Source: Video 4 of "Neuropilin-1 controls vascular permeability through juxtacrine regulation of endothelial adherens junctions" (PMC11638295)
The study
The authors delete NRP1, a co-receptor for VEGFA and VEGFR2, either in endothelial cells only or in all cells of mice, and test how vessels in different tissues respond to VEGFA.

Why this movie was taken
It shows the ear dermis of a living, sedated global knock-out mouse (Nrp1 fl/fl with Actb-Cre, tamoxifen-treated), to compare with a Cre-negative littermate in Video 3. 2000 kDa FITC-dextran was injected into the tail vein to fill the circulation. About 0.1 µl VEGFA (100 ng/µl) was injected into the ear skin with a fine needle, together with a 10 kDa TRITC-dextran tracer. Single panel, Leica SP8 single-photon time-lapse. Pseudo-colour shows FITC-dextran intensity, dark blue low to yellow-white high. No clock or scale bar is visible; the frame interval is not given. The black lower part of the last frame carries no image.

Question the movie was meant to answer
Does the circulating dextran stay inside the vessels after VEGFA is injected in this genotype, and if not, where, when and how much escapes?

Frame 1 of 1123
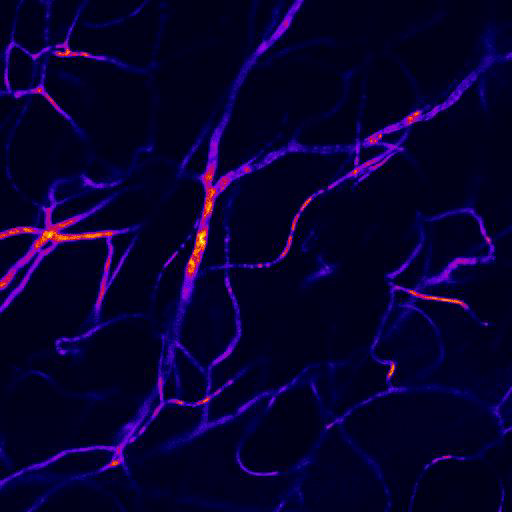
The blood vessels of the ear dermis form a branching network in which a wide trunk, probably a venule, joins finer vessels and capillary loops. A continuous endothelium lines them, its cells held together by VE-cadherin junctions, with pericytes outside. At rest, this wall passes water and small solutes but holds back particles as large as 2000 kDa dextran. VEGFA acting on VEGFR2 is known to loosen these junctions, mainly in capillaries and postcapillary venules, letting large molecules out. NRP1 can bind VEGFA and shape VEGFR2 signalling, either within the endothelial cell or from a neighbouring perivascular cell. The global knock-out should remove both sources, so the movie asks whether the endothelium still opens to VEGFA, and how strongly.

For now the barrier appears intact: FITC-dextran fills the lumens with fairly sharp edges, and the dermis between vessels is almost empty, with no plume beside any wall. The beaded, broken signal in narrow capillaries and the mottling in the trunk probably come from blood cells displacing labelled plasma. Brightness differs between vessels partly through depth and focus, so bright segments need not be leak sites. This frame alone cannot show whether VEGFA has already arrived.

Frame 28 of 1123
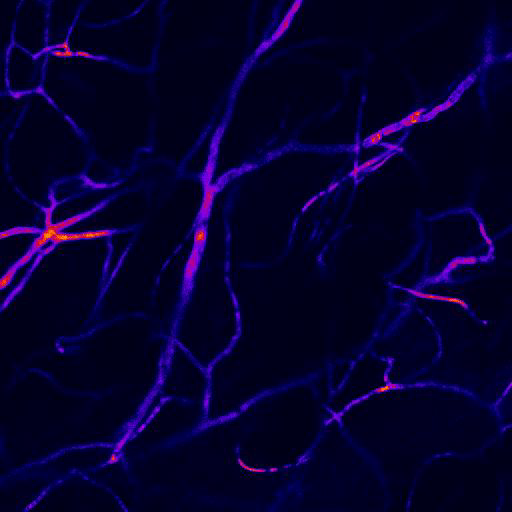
The dermis in the centre of the field probably shifts in depth here, as it would if the fine needle pressed on the skin or the injected fluid lifted it; neither needle nor TRITC tracer is visible to confirm this. The vessels hold steady at first, then the central venule and the curved capillary beside it fade together within a few frames and partly return, while vessels at the edges of the field change much less. Other capillary segments come into view toward the lower right, including a crossing that was barely seen before, which favours a change of focal plane over loss of plasma. Brief compression or constriction slowing flow could add to the fading.

The endothelium shows no sign of opening: the dermis stays dark beside the dimmed vessels, with no spreading cloud. Faint streaks beside the curved capillary are new, but their thin, linear form suggests small vessels or tissue structure at another depth rather than escaped dextran. If VEGFA has just arrived, junction loosening would still have to follow.

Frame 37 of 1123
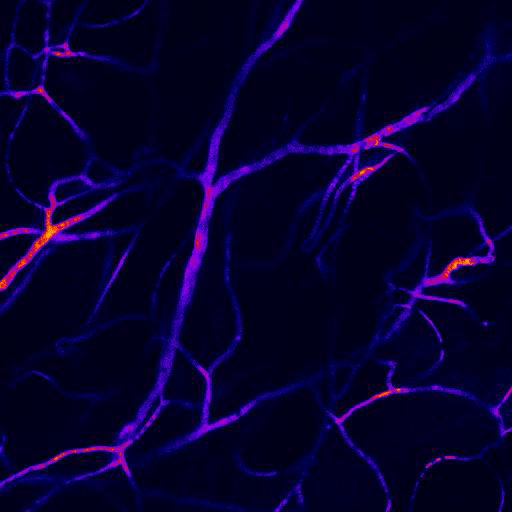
The dermis passes through the focal plane, first one way and then back beyond its starting depth, while its vessels stay filled and closed. The central venule dims along its lower half as fine capillaries beside it and near the left-hand junction brighten. That pattern then reverses: the venule returns along the same course and is brighter at the end, while those capillaries fade. Such reciprocal swapping shows a network stacked at several depths and argues against constriction or plasma loss. The faint streaks by the curved capillary now resolve into narrow, parallel vessels, apparently a hairpin loop, supporting the earlier view that they were not escaped dextran.

The needle, injected fluid or breathing could move the tissue, but simple refocusing fits equally well. Three related movies of injected ears also change focal plane before most of their leakage, so an injection here is a fair guess, not something the frames show.

The endothelium still holds the 2000 kDa dextran: the dermis stays dark beside every vessel brought into focus. Whether VEGFA has reached these vessels remains unknown.

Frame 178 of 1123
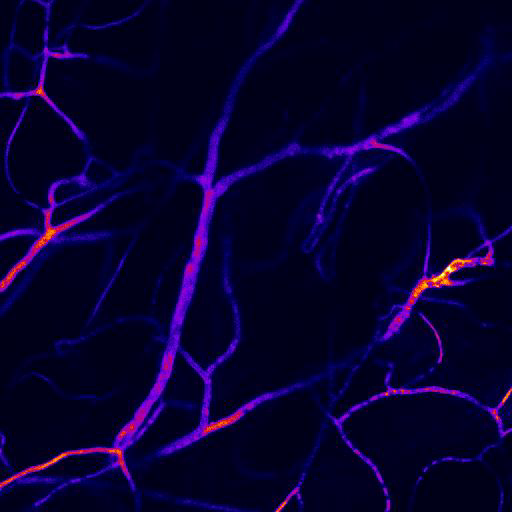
The endothelium still retains the 2000 kDa dextran over this longer stretch: the dermis between vessels stays dark, and no cloud spreads from any wall.

The tissue probably keeps drifting slowly in depth. The lower central venule brightens and stays brighter, while the forked capillary beside it brightens, then dims again without leaving signal around it. On the right, a long arching capillary emerges, linking the upper branch to the tortuous vessel, as fine side branches nearby fade. The hairpin's closed tip is now clear, confirming a capillary loop.

The tortuous vessel changes most. Its signal rises and extends along the adjoining wider segment, then persists. Focus is the likeliest cause, although dilation or plasma pooling could contribute. Because the gain follows the lumen, it isn't evidence of leakage, but this wall is worth watching.

Shifting dark gaps in the narrow capillaries suggest blood cells are still passing, so dextran is probably still being delivered. Without evidence that VEGFA has arrived, retention cannot yet be read as resistance to it.

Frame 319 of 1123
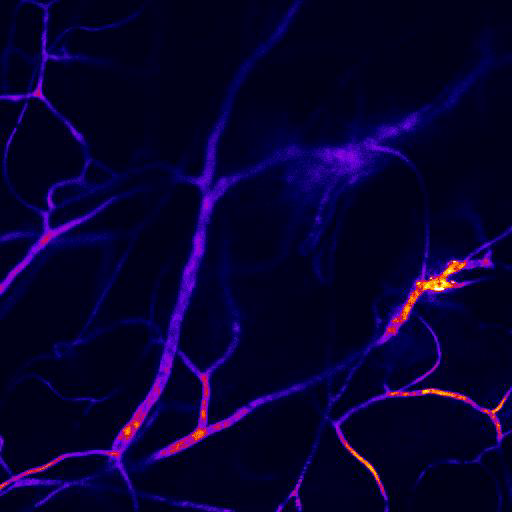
The endothelium of the upper branch now appears to open where fine vessels join near the hairpin loop. A faint haze appears there from about frames 193–209, then strengthens and spreads into the dermis, mainly downward and toward the central venule, until it blurs the wall and the hairpin's base. Focus is still drifting, but drift alone would not readily produce a growing cloud beside one stretch while the central venule keeps its edges.

The 2000 kDa dextran is probably passing through gaps between endothelial cells, as VEGFR2 signalling is known to loosen VE-cadherin junctions. If VEGFA caused it, these vessels can still leak despite Nrp1 deletion. That has precedent: endothelial Nrp1-null skin leaked less in response to VEGF164, but kept a residual response (PMC5379968). Needle injury or incomplete deletion could also explain it.

The tortuous vessel probably starts to leak at nearly the same time. Its lumen brightens, and a fainter haze grows below its lower part and later above it. Near-simultaneous opening of separate vessels suggests a shared stimulus reaching uneven walls, more than one local weak point. Beside the forked capillary there is only a slight late rise. Most walls still hold.

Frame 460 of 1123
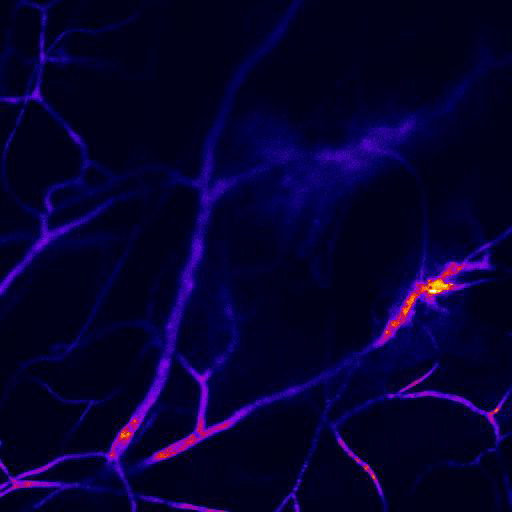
The vessels leak more, and at more sites. At the upper branch, escaped dextran spreads toward the central venule and to both sides, roughly doubling the area of hazy dermis around it by frame 460. The core near the hairpin dims, but the venule's lumen dims about as much, so the core's loss does not show that efflux has slowed. The total haze in this plane grows until about frame 417 and then levels off. The 2000 kDa tracer is probably carried through the matrix mostly by interstitial fluid, because it diffuses slowly.

The tortuous vessel's edge turns ragged, and an irregular fringe and haze grow below it, strengthening the case for a second leak, although small side branches could contribute.

The forked capillary probably becomes a third. The upper part of its curved limb loses its sharp edge, and from about frame 353 a faint haze rises on both sides while the limb gets no brighter. Focus drift helps blur the limb, and dextran from the upper leak could add to the haze.

The thin capillary below the tortuous vessel breaks into beads and partly empties, so blood cells may be displacing plasma there, though drift could hide part of it. Vessels farther from these sites still hold.

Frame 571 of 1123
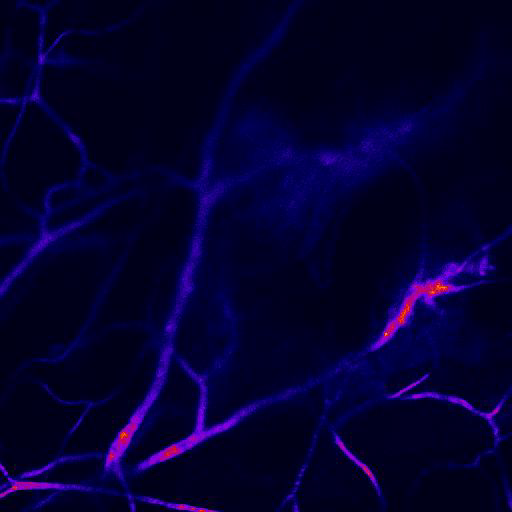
The leaked dextran keeps spreading thinly while the vessels that supplied it fade from view. At the upper branch the core dims, leaving a few dim spots, yet the haze on the side toward the central venule strengthens steadily and its area still grows slightly. The total escaped signal hardly changes. The earlier load is probably being redistributed through the matrix, with little net addition in this plane. Junction resealing, weaker flow through this branch or focus drift could each explain that, and the frames cannot separate them.

The tortuous vessel loses its brightest signal gradually, but its ragged fringe stays and the haze below it broadens toward and beyond the arching capillary. The end of its side branch turns from a smooth tube into a speckled, irregular patch, perhaps from further leakage, though tissue drift could contribute.

The forked capillary's curved limb nearly disappears into a soft patch of haze that holds its strength as the lumen dims. That favours a real third leak over blur alone.

Intact vessels dim too, so bleaching, falling plasma tracer or drift accounts for part of every loss, and fading alone isn't recovery. The central venule and lower-left vessels show no plume of their own.

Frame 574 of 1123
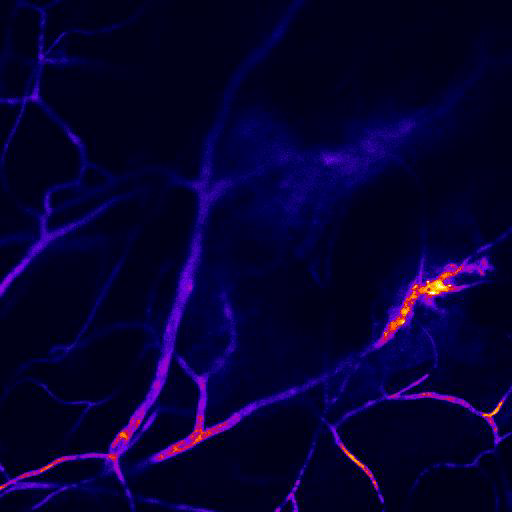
The vessels probably did not change their own state here; the dermis jumped to a different focal depth. Within a frame or two the tortuous vessel, central venule, forked capillary and right-hand capillaries all brighten, while the lowest left-hand vessel fades as a capillary just above it lights up. A step this fast, with opposite changes in neighbouring vessels, fits refocusing better than a surge of plasma or new leakage, though a raised detector setting could add to it.

The recovery shows that much of the lumens' gradual dimming was focus drift, and that the plasma still carries ample dextran.

The upper leak has regained only a little signal so far and stays diffuse. The tortuous vessel keeps its ragged fringe and faint haze at the new depth, supporting a real leak, although a fine capillary now resolved below it may account for some of that signal. The forked capillary's curved limb returns as a faint, soft-edged line with haze still beside it, while the fork's stem is sharp. The central venule's wall still shows no haze.

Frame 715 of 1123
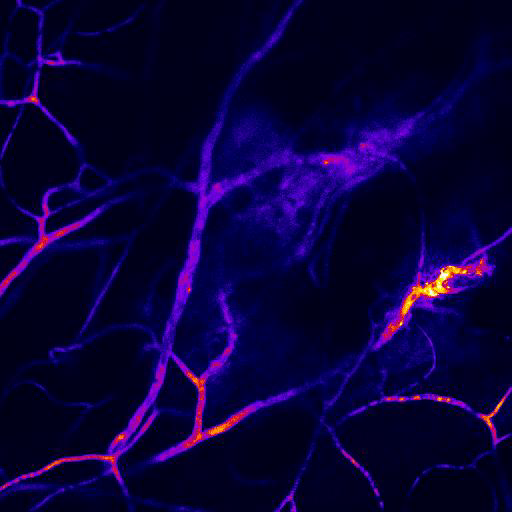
The leaks continue to load the dermis, even as the lumens dim. A first step, in which the upper haze, the hairpin and the central venule all brighten together, is again most likely refocusing, and it shows that the hairpin still contains dextran.

After that step the sites diverge. Between about frames 585 and 715 the venule's lumen and the core of the upper leak both lose roughly 30% of their signal, probably through focus drift or bleaching. Over the same frames, the haze beside the forked capillary gains about two-thirds and that above the tortuous vessel more than a third. A shared change in focus or detection would not readily raise haze and lower lumens together, so dextran is probably still escaping at these two sites, with spread from neighbouring haze contributing.

The forked capillary's curved limb now shows ragged spurs and fuzzy edges while its stem stays smooth, making it a probable third leak. The tortuous vessel keeps its intense signal, consistent with plasma pooling or dextran held against its wall.

At the upper branch, rounded dark gaps and an abrupt edge beside the hairpin suggest cells or skin appendages, perhaps adipocytes or a follicle, that exclude the tracer. The lower-left vessels still hold.

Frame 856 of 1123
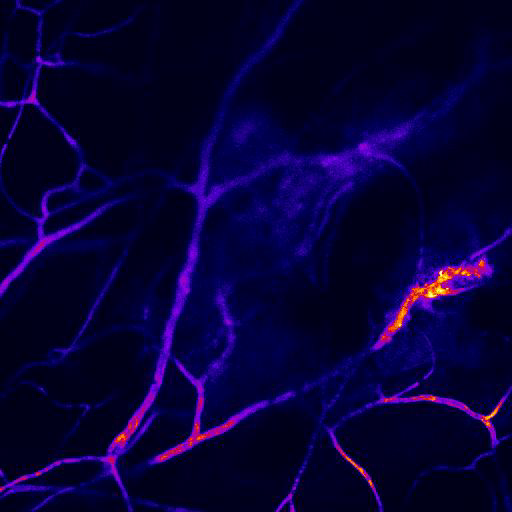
The leaks approach a plateau. Around the forked capillary the escaped dextran gains very little more, peaking near frame 800 and then holding, while its lumen keeps dimming. Around the tortuous vessel the haze still creeps outward beyond the arching capillary. Continued efflux is therefore probably small, and redistribution of dextran already in the matrix could explain the remaining spread.

At the upper branch, the escaped dextran dims by about 30% and its brighter core evens out, while its outer limit barely moves and the dark rounded gaps remain. The central venule's lumen dims by the same proportion, so focus drift or bleaching explains this as well as clearance does, and junction resealing is unproven. In wild-type ear skin, venules stopped leaking 2000 kDa dextran about 6 minutes after leakage began (PMC6048163), so closure would be plausible.

The tortuous vessel keeps a far stronger, granular signal whose bright spots shift and fluctuate. Slow-moving plasma, or dextran caught against the wall, would fit.

The thin capillary below it changes from beads to a continuous, brighter column, perhaps with fewer red cells passing, though focus may contribute.

The forked capillary's limb stays fuzzy inside a persistent haze, so it remains a probable third leak. The lower-left vessels still hold.

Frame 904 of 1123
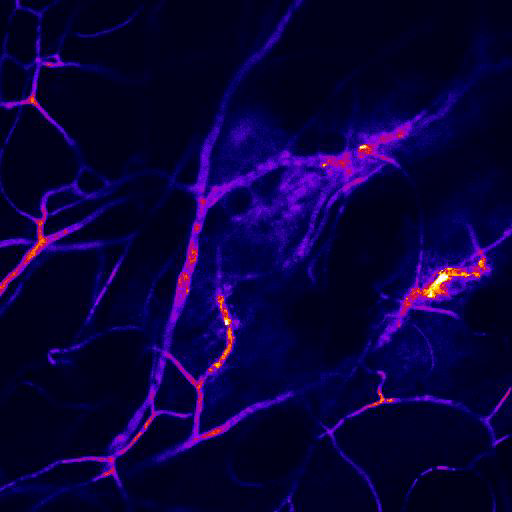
The vessels and their leaks hold almost steady for most of this interval, then the dermis jumps to another focal depth. The upper branch, hairpin and forked capillary brighten together, while the right-hand arching capillary and the lower part of the tortuous vessel fade. New leakage would not produce such opposite changes so abruptly.

The upper leak therefore still holds plenty of dextran, and its preceding fade owed much to focus. The escaped tracer forms a mottled patch around sharply rounded dark gaps, as expected if it fills the matrix between cells or appendages that exclude it. Both hairpin limbs remain filled, with distinct edges.

The forked capillary's curved limb now shows intense, granular signal with specks just outside its upper part, set in a haze that fills the dermis on both sides. Those surroundings were dark at a similar depth before the leaks began, so this strengthens the case for a third leak, with dextran perhaps also held at the wall. Some spurs on the tortuous vessel now resolve into fine, straight branches, so its fringe is only partly leakage. Above and below it the haze remains. The central venule still shows no plume of its own.

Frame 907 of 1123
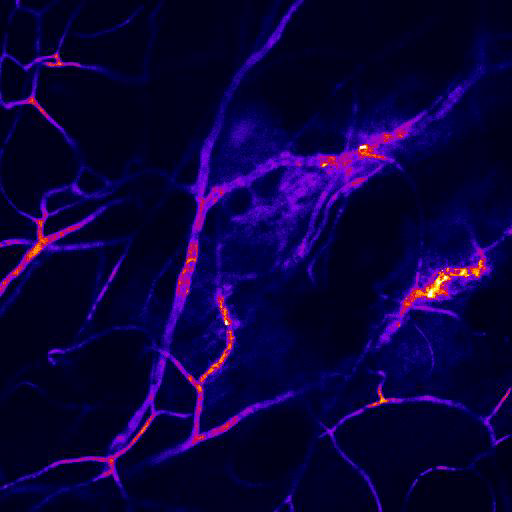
The vessels probably did not change state over these three frames; the dermis is still settling at its new depth. The upper branch sharpens along its far end, where a thin parallel channel now separates from it, and a fine capillary appears just above its bright junction. The upper-left capillary crossing brightens too, while the short side branch above the tortuous vessel fades. Opposite changes this quick fit refocusing, not a new burst of efflux.

The leaked dextran at the upper branch keeps its outline and its dark rounded gaps, so it remains lodged in the matrix. The tortuous vessel's ragged fringe also survives as its side branch dims, which supports some dextran lying outside that wall.

The forked capillary's curved limb now joins the fork as a smoother, continuous tube, so part of its fuzziness came from focus. Specks remain beside its upper part, however, and the haze on both sides is unchanged by the sharpening, as expected if dextran lies outside this wall too. The central venule still shows no plume.

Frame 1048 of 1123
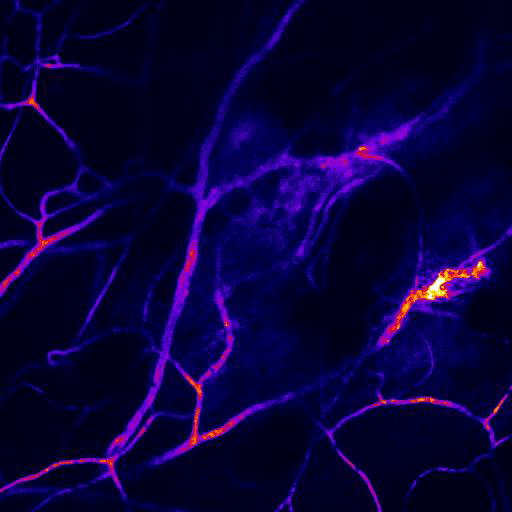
The leaks neither spread nor clear decisively here; the dermis drifts slowly through focus. The upper branch and the forked capillary's curved limb dim gradually, while the fork's stem, the lower tortuous segment and the thin capillary joining it to the upper branch brighten. Such opposite trends fit a changing depth better than resealing or fresh efflux.

At the upper branch, the escaped dextran keeps its limits but fades with its parent vessel. Several small rounded gaps now show at its lower edge, giving a honeycomb that strengthens the idea of tracer lodged in matrix between excluding cells, possibly adipocytes.

The tortuous vessel's granular core becomes broader and brighter, and its ragged margin persists. Focus, pooled plasma or continuing local escape could each contribute, but no new cloud advances from it. Its lower segment fills as a smooth tube, so that gain is probably within the lumen.

The haze on the forked capillary's outer side barely changes while the limb itself loses almost half its signal, and specks remain beside it. Signal that outlasts the lumen this way supports dextran lodged outside a third leaking wall. The central venule still shows no plume.

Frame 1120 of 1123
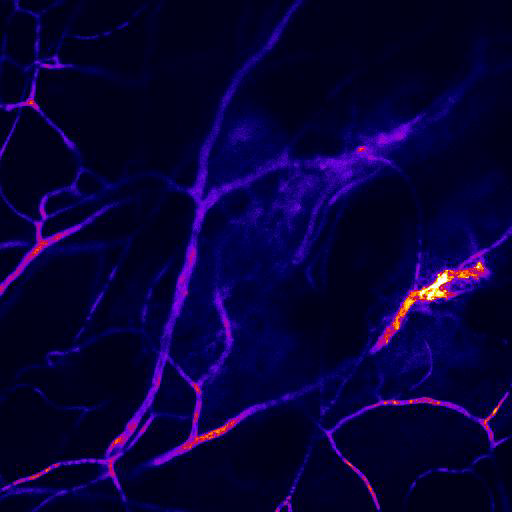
The vessels end the interval much as they began, with the old leaks still in place and no new one opening. At the upper branch, the escaped dextran keeps its limits and its honeycomb of rounded gaps, but dims along with its parent vessel, so bleaching or drift explains this as well as slow clearance does. The haze around the forked capillary and the tortuous vessel dims only slightly.

The hairpin and the forked capillary brighten and dim repeatedly, with broken columns in nearby capillaries. Passing blood cells probably still displace plasma there, so some perfusion likely continues. The fork's stem also loses its recent gain, so that was a fluctuation.

The tortuous vessel's core flickers but ends at least as bright, without advancing into the dermis; pooled plasma or dextran held at the wall remains likely. The central venule still shows no plume of its own.

In this knock-out, then, large dextran probably escaped at three sites and then lingered. Without visible VEGFA arrival, and with only one animal here, the frames cannot show how Nrp1 loss changed that response.

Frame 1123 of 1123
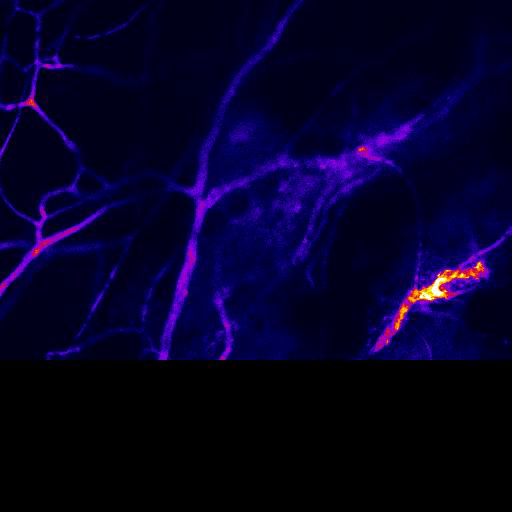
The leaks hold to the end: in the part of the dermis still imaged, no vessel opens further or clears. The scan stops partway through this last frame, so the missing fork stem, arching capillary and lower venule say nothing about blood flow.

At the upper branch, the escaped dextran still surrounds its dark rounded gaps, and both hairpin limbs remain visible, so the tracer is still lodged in the matrix. The tortuous vessel keeps its intense, granular core and ragged margin; its bright spots rearrange only within their usual flicker. Specks and haze still flank the forked capillary's curved limb, as expected if dextran also left that wall. The visible stretch of the central venule shows no plume of its own.

Vessels in this Nrp1 knock-out thus probably still let 2000 kDa dextran out, but patchily. Whether VEGFA caused this cannot be told from these frames. The littermate movie identified by file order leaks into far more of its dermis, which would fit a weaker response here, but one field per genotype cannot establish that.

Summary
The endothelium of dermal vessels normally keeps 2000 kDa dextran in the blood. VEGFA acting through VEGFR2 is known to loosen VE-cadherin junctions, and NRP1 can modulate that signal. In this global knock-out, the walls held the tracer at frame 1 and through frame 178. From about frames 193–209, the upper branch probably opened where fine vessels join it near the hairpin loop, and a fainter haze began below the tortuous vessel. By about frame 353 the forked capillary's curved limb had probably become a third leak. The upper haze widened until about frame 571, then largely kept its limits. Around the other two sites haze kept rising until about frame 800, even as lumens dimmed. Much of the apparent fading was focus drift, because signal returned after the depth jumps near frames 574 and 904. Escaped dextran was still lodged between dark rounded gaps at frame 1123, while the central venule never showed a plume of its own. The frame interval is unknown, so these times cannot be converted to minutes.

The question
Largely answered for whether, where and in which frames; only roughly for how much. Dextran does not all stay inside: it probably escapes at the upper branch, the tortuous vessel and the forked capillary, while many walls hold. Late in the movie, detectable haze covers about a fifth of the tissue between vessels in this plane. The absolute amount cannot be measured, because focus shifts and possible bleaching change brightness, and one plane misses other depths. Delay after VEGFA is unknown, since neither needle nor TRITC tracer is visible. In the littermate movie identified by file order, haze at the same display threshold covers about three-fifths of that tissue. This fits leakage reduced but not abolished. Earlier work found the same pattern after endothelial Nrp1 deletion, in skin tested with an albumin-bound dye (PMC5379968). Differences in dose, depth, detector settings or field could also explain it, as could needle injury or incomplete deletion here, so replicate mice are needed.

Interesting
1. Leakage is patchy: the upper branch leaks while the connected central venule shows no plume. In wild-type ear skin, VEGFA opens capillaries and venules with little Claudin5 (PMC6048163), so junction composition may differ here, as may pericyte cover or local VEGFA dose. I am fairly sure of the pattern, not the cause. Imaging the TRITC tracer alongside, vehicle injections, and later staining for Claudin5, VE-cadherin, pericytes and NRP1 would test this.

2. Escaped dextran settles around sharply rounded gaps (frames 907, 1123) and barely enters the dark area beyond the hairpin. Similar dark rounded areas interrupt the leaks in the control movies, so they are probably normal skin structures. Adipocytes or skin appendages may exclude the tracer and channel interstitial flow. The exclusion is fairly certain, the cell identity a guess. Lipid dye, collagen second-harmonic imaging and lymphatic labelling would help.

3. The tortuous vessel keeps an intense, granular core as other lumens fluctuate (319–1123). Slowed plasma, a small thrombus or dextran caught at the basement membrane could explain it; VEGFA is known to slow flow in ear capillaries and venules (PMC6048163). The persistence is clear, the mechanism uncertain. Labelled platelets, red-cell velocity, photobleaching recovery and collagen IV staining, with depth stacks, would separate these.

